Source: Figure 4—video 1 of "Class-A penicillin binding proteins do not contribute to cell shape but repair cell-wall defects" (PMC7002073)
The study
The authors change the levels of the cell-wall-synthesizing enzymes PBP1a and PBP1b in E. coli and examine cell shape, cell-wall mechanics and the motion of single PBP1b molecules.

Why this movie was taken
It is a sample of the data used to track single GFP-PBP1b molecules in living cells on agarose pads. Most GFP is bleached first so that single molecules can be seen. Top row, AV44 G14: PBP1b at about 30% and PBP1a (RFP fusion) at about 1300% of wild-type level. Bottom row, AV51 G14: PBP1b at about 30%, PBP1a gene deleted. The caption says left/right, but the labels in the frames place the strains top/bottom. Right panels: GFP-PBP1b fluorescence with overlaid coloured trajectories; the colour code is not given. Left panels: apparently brightfield views of the same cells (not stated). Caption says TIRF; Methods say HILO. Images every 60 ms; clock runs 0 to 12 s. Scale bar 4 µm.

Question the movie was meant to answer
How do single PBP1b molecules move, and does their motion differ between the two strains?

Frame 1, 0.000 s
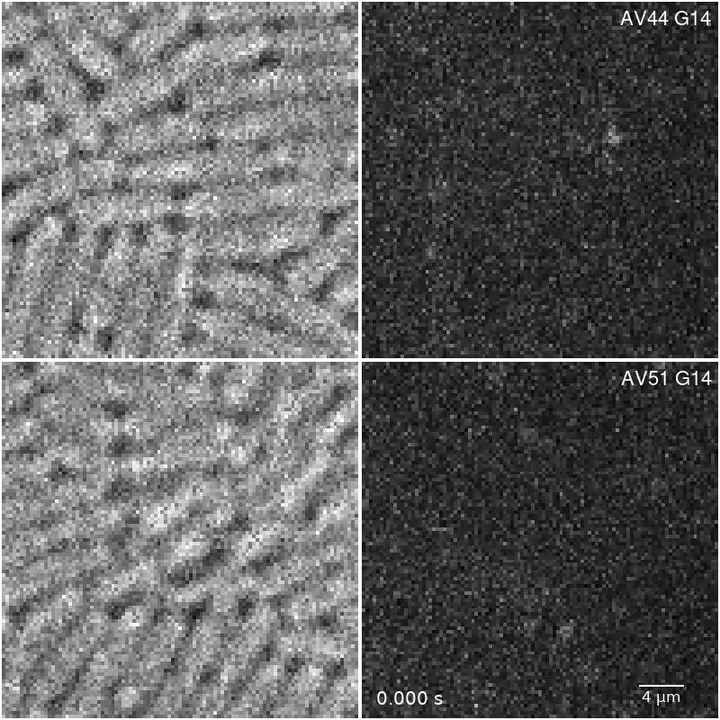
In both strains, rod-shaped E. coli cells lie packed side by side, each enclosed by a peptidoglycan wall that bears turgor and must be enlarged and repaired without breaking. PBP1b helps do this: one helix anchors it in the inner membrane, and its periplasmic domains polymerise lipid II into glycan strands and crosslink them into the wall. From other work, it is activated by LpoB, a lipoprotein reaching in from the outer membrane, and cells need either PBP1a or PBP1b to survive. The ΔPBP1a cells (AV51) therefore rely on PBP1b at about 30% of its normal level, whereas AV44 cells carry a large excess of PBP1a.

The experiment asks whether this changes how PBP1b moves. A molecule searching the membrane should wander, while one held by the wall or a partner should stay nearly still; pausing would suggest binding but would not prove synthesis.

At the start, most GFP-PBP1b is already dark from deliberate bleaching, so the few visible molecules under-report the enzyme present. One faint spot stands out in AV44, and only weaker candidates near the noise appear in AV51. No trajectories are drawn yet, so neither motion nor a strain difference can be judged. By the printed scale bar the cells lie more than 3 µm apart, although E. coli is usually about 1 µm wide, so distances read from it are probably about threefold too long.

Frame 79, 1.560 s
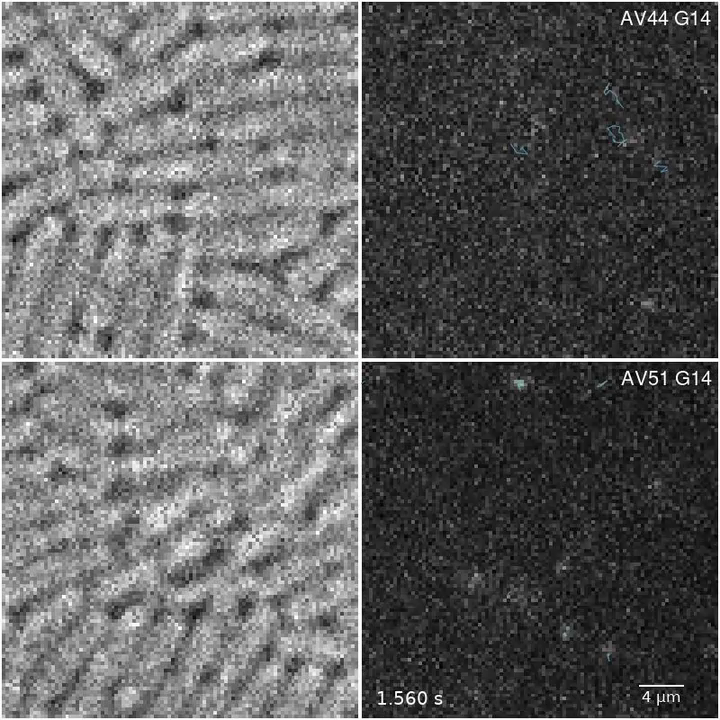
Individual PBP1b molecules in the AV44 cells are now visibly wandering in the inner membrane. Four tracks have accumulated, each folding back on itself within roughly a cell width and showing no steady heading. This fits a membrane-anchored enzyme diffusing in search of substrate, partners or gaps in the wall, rather than riding processively with a synthesis machine. Localization error at this signal level probably adds to the jaggedness. Tracks remain after their molecules go dark, probably by bleaching or leaving the illuminated layer.

In the ΔPBP1a cells, one bright molecule has left a compact track, and a few others have left only short ones. One of these lies on the faint spot present at the start: signal recurs there in nearly the same place while its track barely grows, so it may be a held molecule, though residual fluorescence could look the same. This hints at more confinement without PBP1a, but so few, brief tracks cannot establish a strain difference.

The cells do not visibly change, as expected: growth takes minutes, so this movement is molecular.

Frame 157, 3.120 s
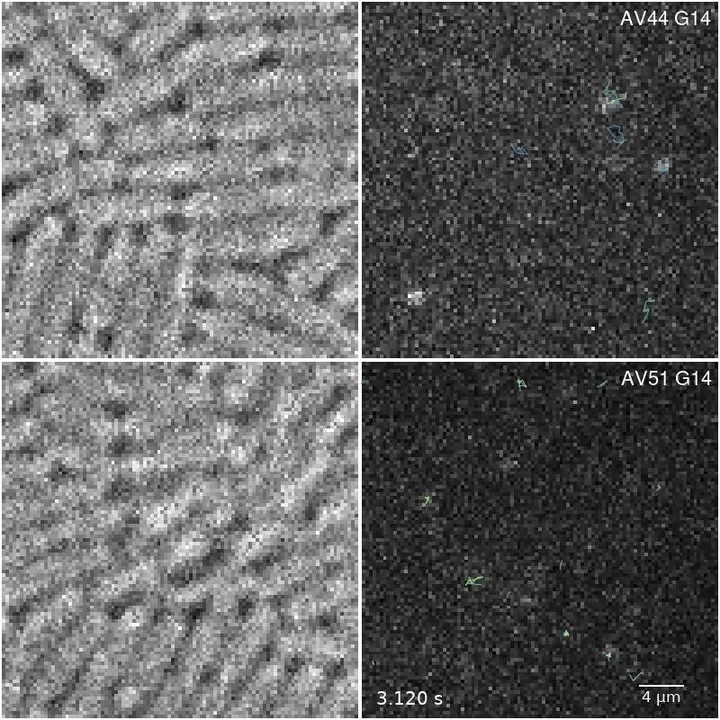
PBP1b now appears to mix wandering and near-stationary behaviour in both strains. In the ΔPBP1a cells, the molecule with the first compact track stays visible at about the same place for roughly another second before fading. The site where signal has recurred since the start now carries a very tight track, within about half a micrometre. Both fit enzymes held by the wall or a partner. Another PBP1b molecule in these cells sweeps across more than a micrometre, so losing PBP1a does not immobilise the whole pool.

In AV44, new tracks near two cells zigzag over about 2 µm, again suggesting free membrane diffusion. Yet the brightest molecule of this interval, first seen at about 2.6 s, stays in one place for roughly 0.4 s and leaves little more than a dot for a track, as a held enzyme would. Signal is also seen again on one earlier track without extending it far, which may reflect a lingering molecule, a return or a different molecule. Excess PBP1a therefore does not keep every PBP1b moving, which weakens a simple "mobile versus held" contrast. Brief tracks and noisy localization leave the bound fractions unresolved.

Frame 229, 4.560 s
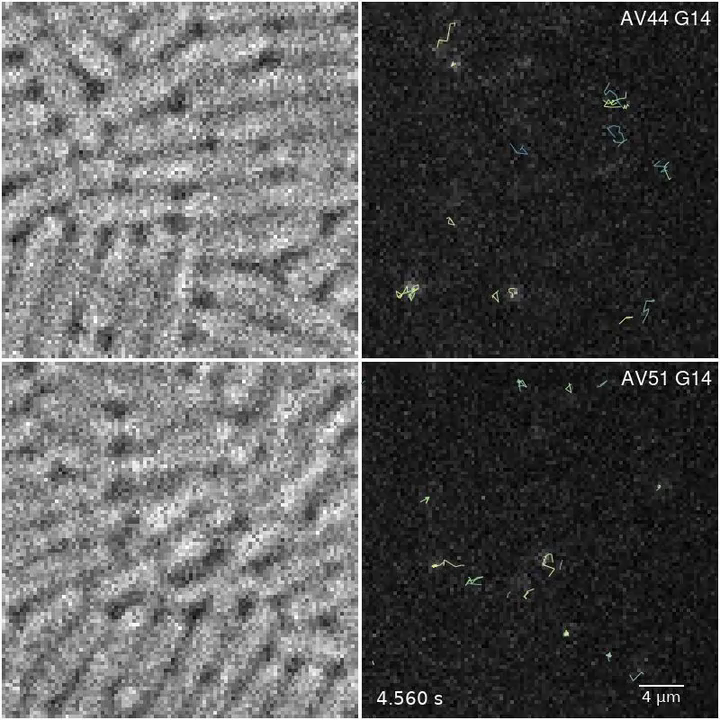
PBP1b is showing both mobile and confined behaviour in each strain, so the hint of more confinement without PBP1a is weakening. In AV44, a bright molecule that had no track at the previous time point lingers for over a second, recrossing a patch about 2 µm long. It stays local but is not immobile, as expected of an enzyme diffusing within a narrow cell's membrane, perhaps with brief captures. At the AV44 site that held the brightest molecule before, signal returns several times between about 3.7 and 4.5 s, while its track stays within about 0.4 µm. One held, blinking enzyme or repeated captures at one place would both look like this. Another AV44 site has gained repeated passes over about 2 µm.

In the ΔPBP1a cells, one PBP1b track spans nearly 3 µm, with its signal repeatedly near one end, and another makes a wide loop. This could be free diffusion interrupted by transient binding to the wall or a partner. The very tight track there barely grows although signal recurs on it, and remains a good candidate for a held enzyme; a new molecule in the same place could look similar.

Small tracks in both strains may simply be short-lived, so compactness alone does not show binding.

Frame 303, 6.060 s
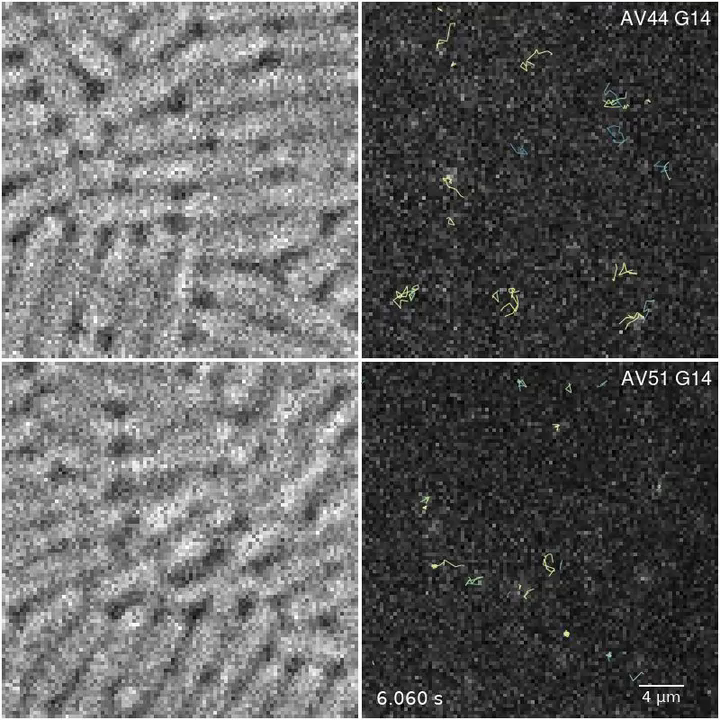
In this interval PBP1b mostly wanders in the PBP1a-overproducing AV44 cells and mostly stays put in the ΔPBP1a cells, so the contrast that seemed to be weakening in the last note regains some support. One AV44 molecule, tracked only briefly before, remains visible for about a second, roams over 2 µm and doubles back. Other new or extended AV44 tracks span 1 to 3 µm, as membrane diffusion would allow. Yet another AV44 molecule moves about 1 µm, then lingers at one end for roughly 0.8 s, which fits capture by the wall or a partner, so binding probably still occurs there.

Without PBP1a, the very tight track becomes denser without widening, as does one end of the nearly 3 µm track, and a new molecule stays compact for about half a second. One possible explanation is that excess PBP1a occupies wall gaps or uses lipid II, leaving PBP1b searching. The sample remains too small to settle this.

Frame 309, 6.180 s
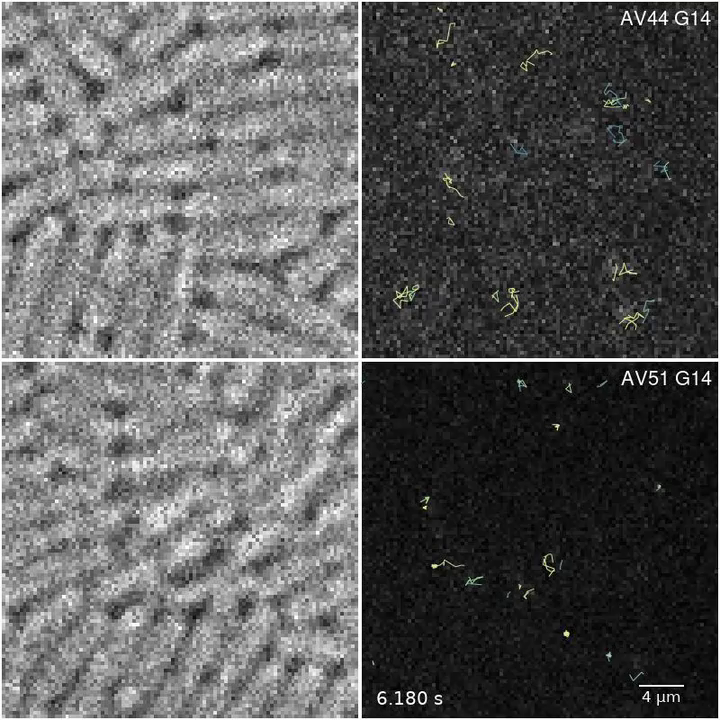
In the AV44 cells, PBP1b continues its local, undirected wandering. Among the most active tracks, one gains a new segment of roughly half to one micrometre in the final step, bending away from its earlier course. A single step this large fits membrane diffusion better than progressive wall synthesis, although localization error could account for part of it. The AV44 molecule that had lingered at one end of its track no longer stands out in the latest image. Bleaching, blinking, or release and loss from the illuminated layer could all explain this, so it does not measure how long PBP1b stays bound.

In the ΔPBP1a cells, weak signal lies on a short track near the edge of the field that has been there since about 1.7 s and is still within about half a micrometre. Signal has recurred at this spot several times, so PBP1b may be held or repeatedly captured there, although these 120 ms cannot tell which. The other tracks barely change. The abrupt dimming of this field, noise included, probably reflects display rescaling rather than loss of PBP1b. The strain comparison is unchanged.

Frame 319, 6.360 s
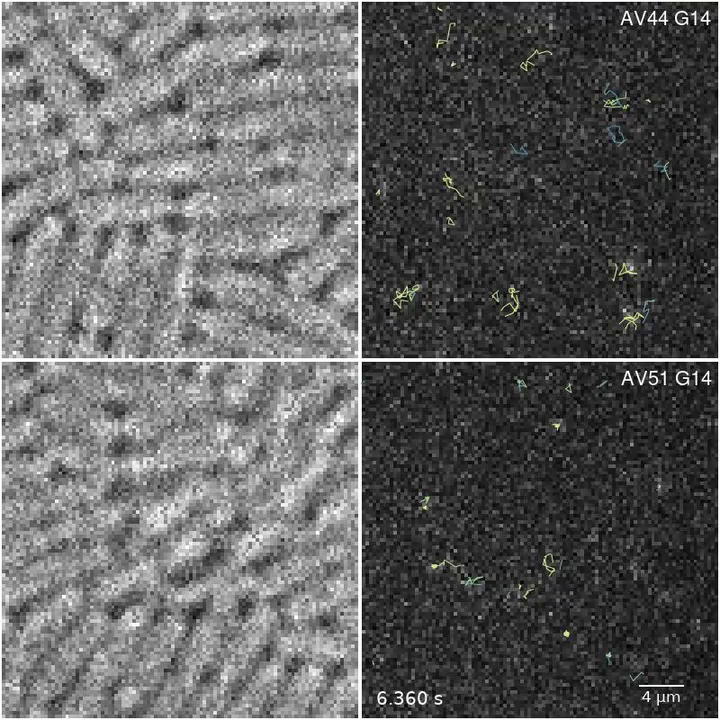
In the AV44 cells, PBP1b keeps moving locally without a steady direction. The molecule that took the large step in the last note adds another short segment, turning back over ground it had already covered. This again fits diffusion in the inner membrane rather than steady travel with a synthesis machine. Signal also persists beside a neighbouring track that barely lengthens, and a very short track appears in another cell, too brief to classify.

In the ΔPBP1a cells, faint signal returns at the site near the edge of the field without lengthening its short track. A second compact track, drawn since about 5.5 s, fills in without widening. Both fit PBP1b held or repeatedly captured by the wall or a partner, but the signal is too weak and intermittent to separate one blinking molecule from successive visitors. The very tight track does not widen. Background noise has returned as well, which supports display rescaling as the cause of the earlier dimming. These 180 ms do not alter the strain comparison.

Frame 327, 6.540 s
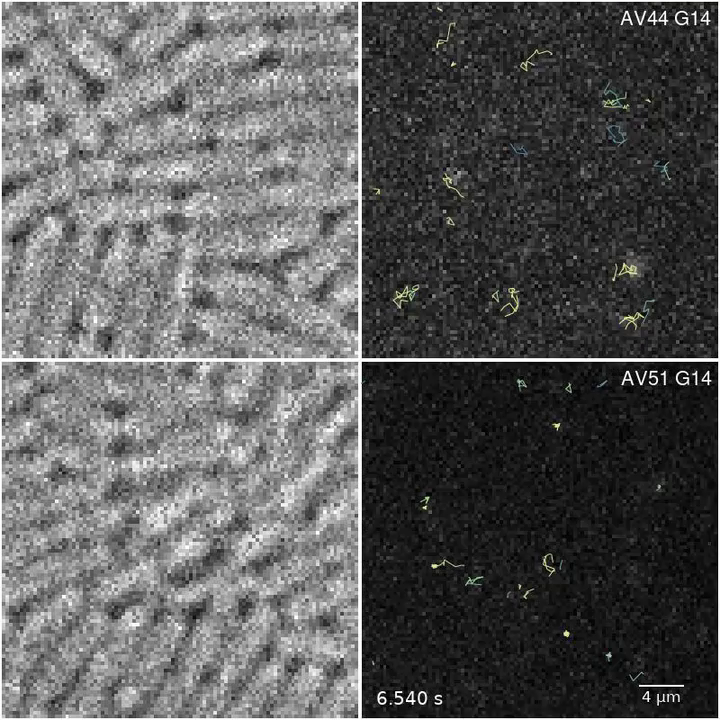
In the AV44 cells, a PBP1b molecule whose signal had persisted beside a barely lengthening track now adds several zigzag segments. They fold back within about 2 µm with no steady heading, so this molecule was probably diffusing within a small area of inner membrane, perhaps with brief pauses, rather than firmly held. The very short AV44 track at the edge of the field lengthens slightly but is still too brief to classify.

In the ΔPBP1a cells, signal flickers again at the site near the edge of the field, almost 5 s after its short track was first drawn, and the track still does not grow. If this is one molecule, its fading was blinking rather than bleaching, and slow diffusion is unlikely because it would have widened the track by now. A fixed site that captures molecules in turn fits equally well. The field dims again, noise included, so PBP1b abundance need not have changed. The suggested strain contrast persists, resting on few molecules.

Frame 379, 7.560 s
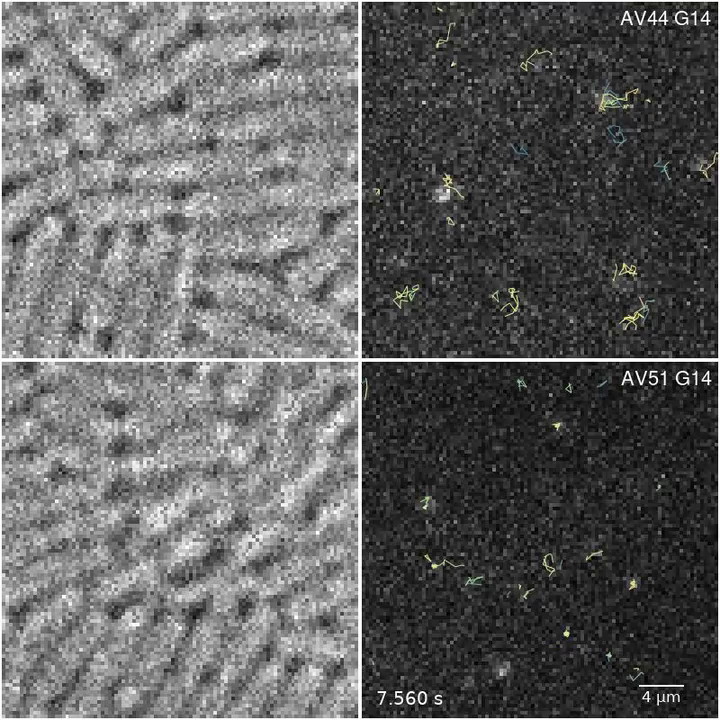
PBP1b shows both confinement and roaming in each strain over this second, so the suggested contrast weakens again. In AV44, a molecule adds a dense knot less than 1 µm across to an existing track, with signal there for about 0.6 s. This fits capture by the wall or a partner, and shows that excess PBP1a does not abolish confinement. Signal later appears roughly 1 µm away, perhaps after release, though it could be a second molecule. Another AV44 track sweeps over about 3 µm and doubles back, as membrane diffusion would allow.

In the ΔPBP1a cells, a new molecule stays within about 0.7 µm for at least half a second, probably held. But another new track covers more than 1 µm, and a separate short track appears just beyond the dense end of the nearly 3 µm track. The two are not joined, so this may be a second molecule passing close by rather than release from the dense end. Transient binding between searches could explain both strains, perhaps in different proportions that these few tracks cannot resolve.

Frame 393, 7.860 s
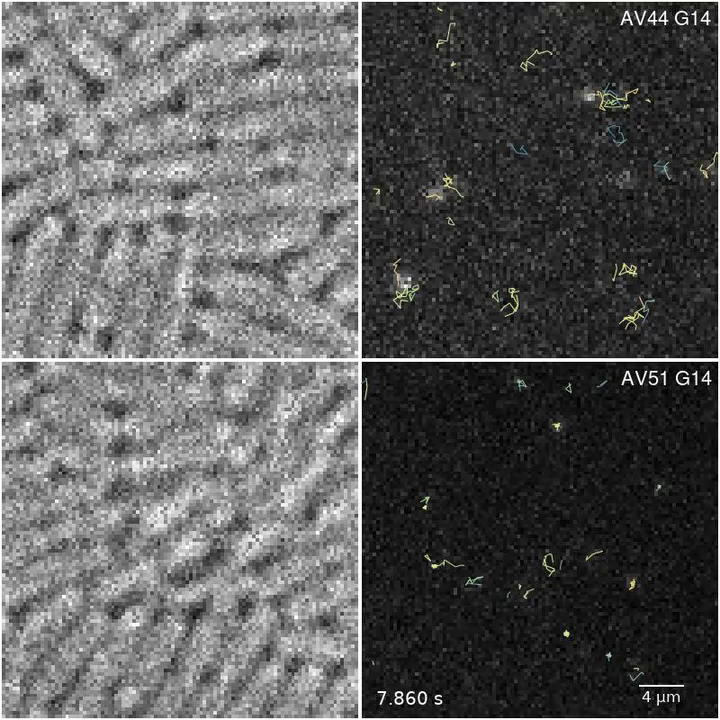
In the AV44 cells, PBP1b is mostly searching in this interval. A molecule first glimpsed shortly before the last note shifts about 2 µm in roughly 0.3 s, ending beside an older track. From other work, wall-synthesis machinery advances only about 10 to 40 nm per second (PMC7089770), so even if the scale bar exaggerates threefold this step is far too fast for processive synthesis and fits diffusion in the inner membrane. A second molecule moves about 1 µm past the end of a well-used track and remains visible there.

The signal seen earlier beside the dense AV44 knot persists and gains its own track, about 1 µm long and not joined to the knot. My suggestion that it was released from the knot is therefore less secure; it may be a second molecule.

In the ΔPBP1a cells, the recent compact molecule stays in place for about 0.2 s more, then fades, so its confinement time is only a lower limit. Signal recurs at other compact sites, including the short track near the edge of the field, while an untracked bright spot flickers in one place for about 0.2 s and fades. The contrast regains slight support, from few molecules.

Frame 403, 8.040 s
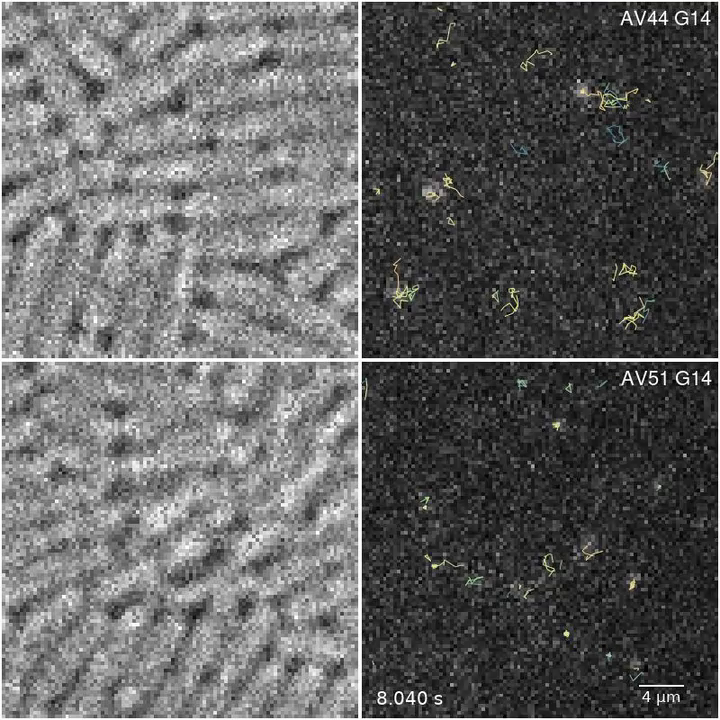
In the AV44 cells, PBP1b is still mostly searching, now close to where it was last seen. The molecule past the end of the well-used track moves on by roughly another micrometre. The one beside the dense knot turns back within about 1 µm, so it may be moving slowly or pausing rather than tightly held. The molecule that made the fast 2 µm shift enters the area of the older track, brightens, then nearly fades. Different molecules can thus cross the same membrane, so overlapping tracks do not prove return to one binding site.

In the ΔPBP1a cells, signal reappears at one earlier mobile track and bends it back over about 1 µm. Its spot is broad, perhaps because the enzyme moved during the exposure. Meanwhile, signal persists within about half a micrometre at two other sites, consistent with held PBP1b. Both behaviours coexist without PBP1a, so the strain comparison remains unresolved.

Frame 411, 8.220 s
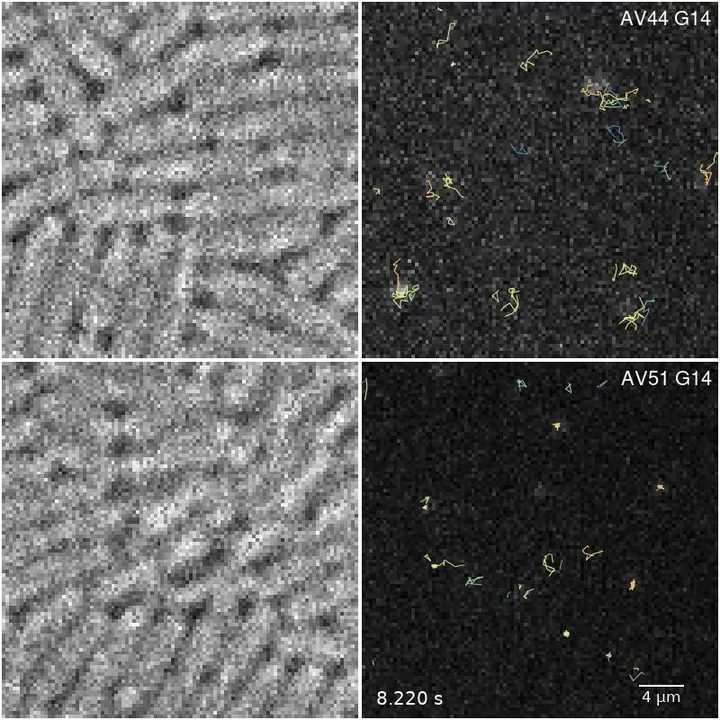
PBP1b in the AV44 cells keeps wandering locally, and one fast mover may now be slowing. The molecule that had advanced past the end of the well-used track turns back by about 1 µm, as an undirected search would. The one beside the dense knot zigzags within roughly 1.5 µm before its signal fades, which favours slow diffusion over tight holding. The molecule that made the fast 2 µm shift had not gone dark, as its near-fading suggested: signal returns where its path meets the older track and persists there. A diffusing enzyme could have been captured there, but another molecule on the overlapping track could look the same.

In the ΔPBP1a cells, the site near the edge of the field, whose short track had not grown for over 6 s, gains a new compact track within about 0.7 µm. PBP1b was probably held there briefly, and the return of signal to the same spot suggests either a long-bound enzyme or a site that captures molecules repeatedly. The bent-back mobile molecule fades with little further movement. Background dims too, so this field's lower brightness probably reflects display rescaling. Slight support for the contrast returns, but 180 ms cannot settle it.

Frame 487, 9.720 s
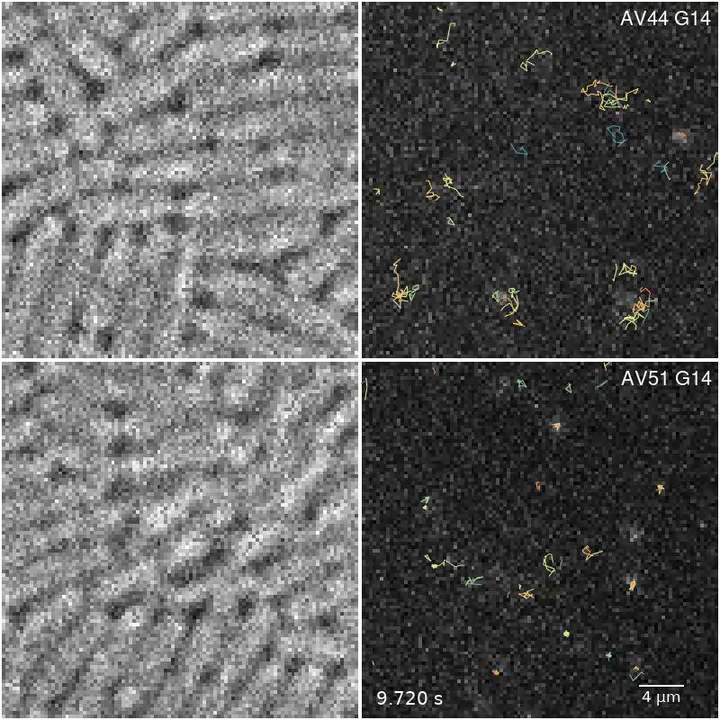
In the AV44 cells, PBP1b again shows what look like captures between searches, so excess PBP1a does not keep it permanently mobile. The fast mover lingers where it met the older track, adding a dense tangle about 1 µm across before its signal is lost within half a second. In another cell, PBP1b signal stays around a new knot for roughly half a second, then a looping path extends more than 1 µm away. If this is one molecule, its confinement was reversible, as expected of transient binding to the wall or a partner. The molecule that had turned back continues about 2 µm along its cell, consistent with diffusion. From about 9.2 s, bright PBP1b signal also appears on another well-used track and shifts along it by up to about 2 µm.

In the ΔPBP1a cells, signal recurs at two compact sites without clearly widening their tracks, and new tracks are mostly under 1 µm. This suggests longer holding or repeated binding without PBP1a, but successive molecules or short visible lifetimes could produce the same pattern. The strains may therefore differ in the balance between binding and searching rather than in kind.

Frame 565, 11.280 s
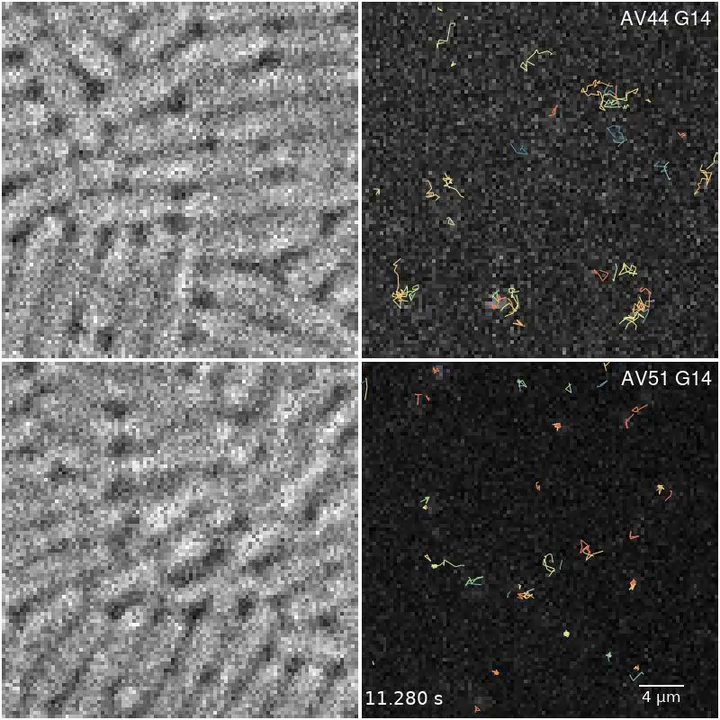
PBP1b stays local for the whole interval at one site in the PBP1a-overproducing AV44 cells, which again weakens a simple "mobile versus held" contrast. The signal that had been shifting along the well-used track settles at its edge by about 9.8 s and recurs there to the end, while its new track stays within about 1.5 µm, folding over ground already covered. A searching enzyme that was then repeatedly captured by the wall or a partner could do this, as could slow diffusion, but the uneven brightness also allows several molecules in turn. Signal lasted a similar time, about 2 s, at two earlier AV44 sites, so such local stays are not exceptional in this strain. Elsewhere in AV44, two new molecules are seen only briefly, leaving tracks of about 1 µm.

In the ΔPBP1a cells, several new tracks are under 1 µm, and a compact one gains steps without widening, as held PBP1b would. Yet a new molecule covers about 2 µm, and another track expands from its earlier patch to over 1 µm. My last note's suggestion of longer holding without PBP1a now looks less secure: many of these tracks are short partly because the molecules are visible only briefly.

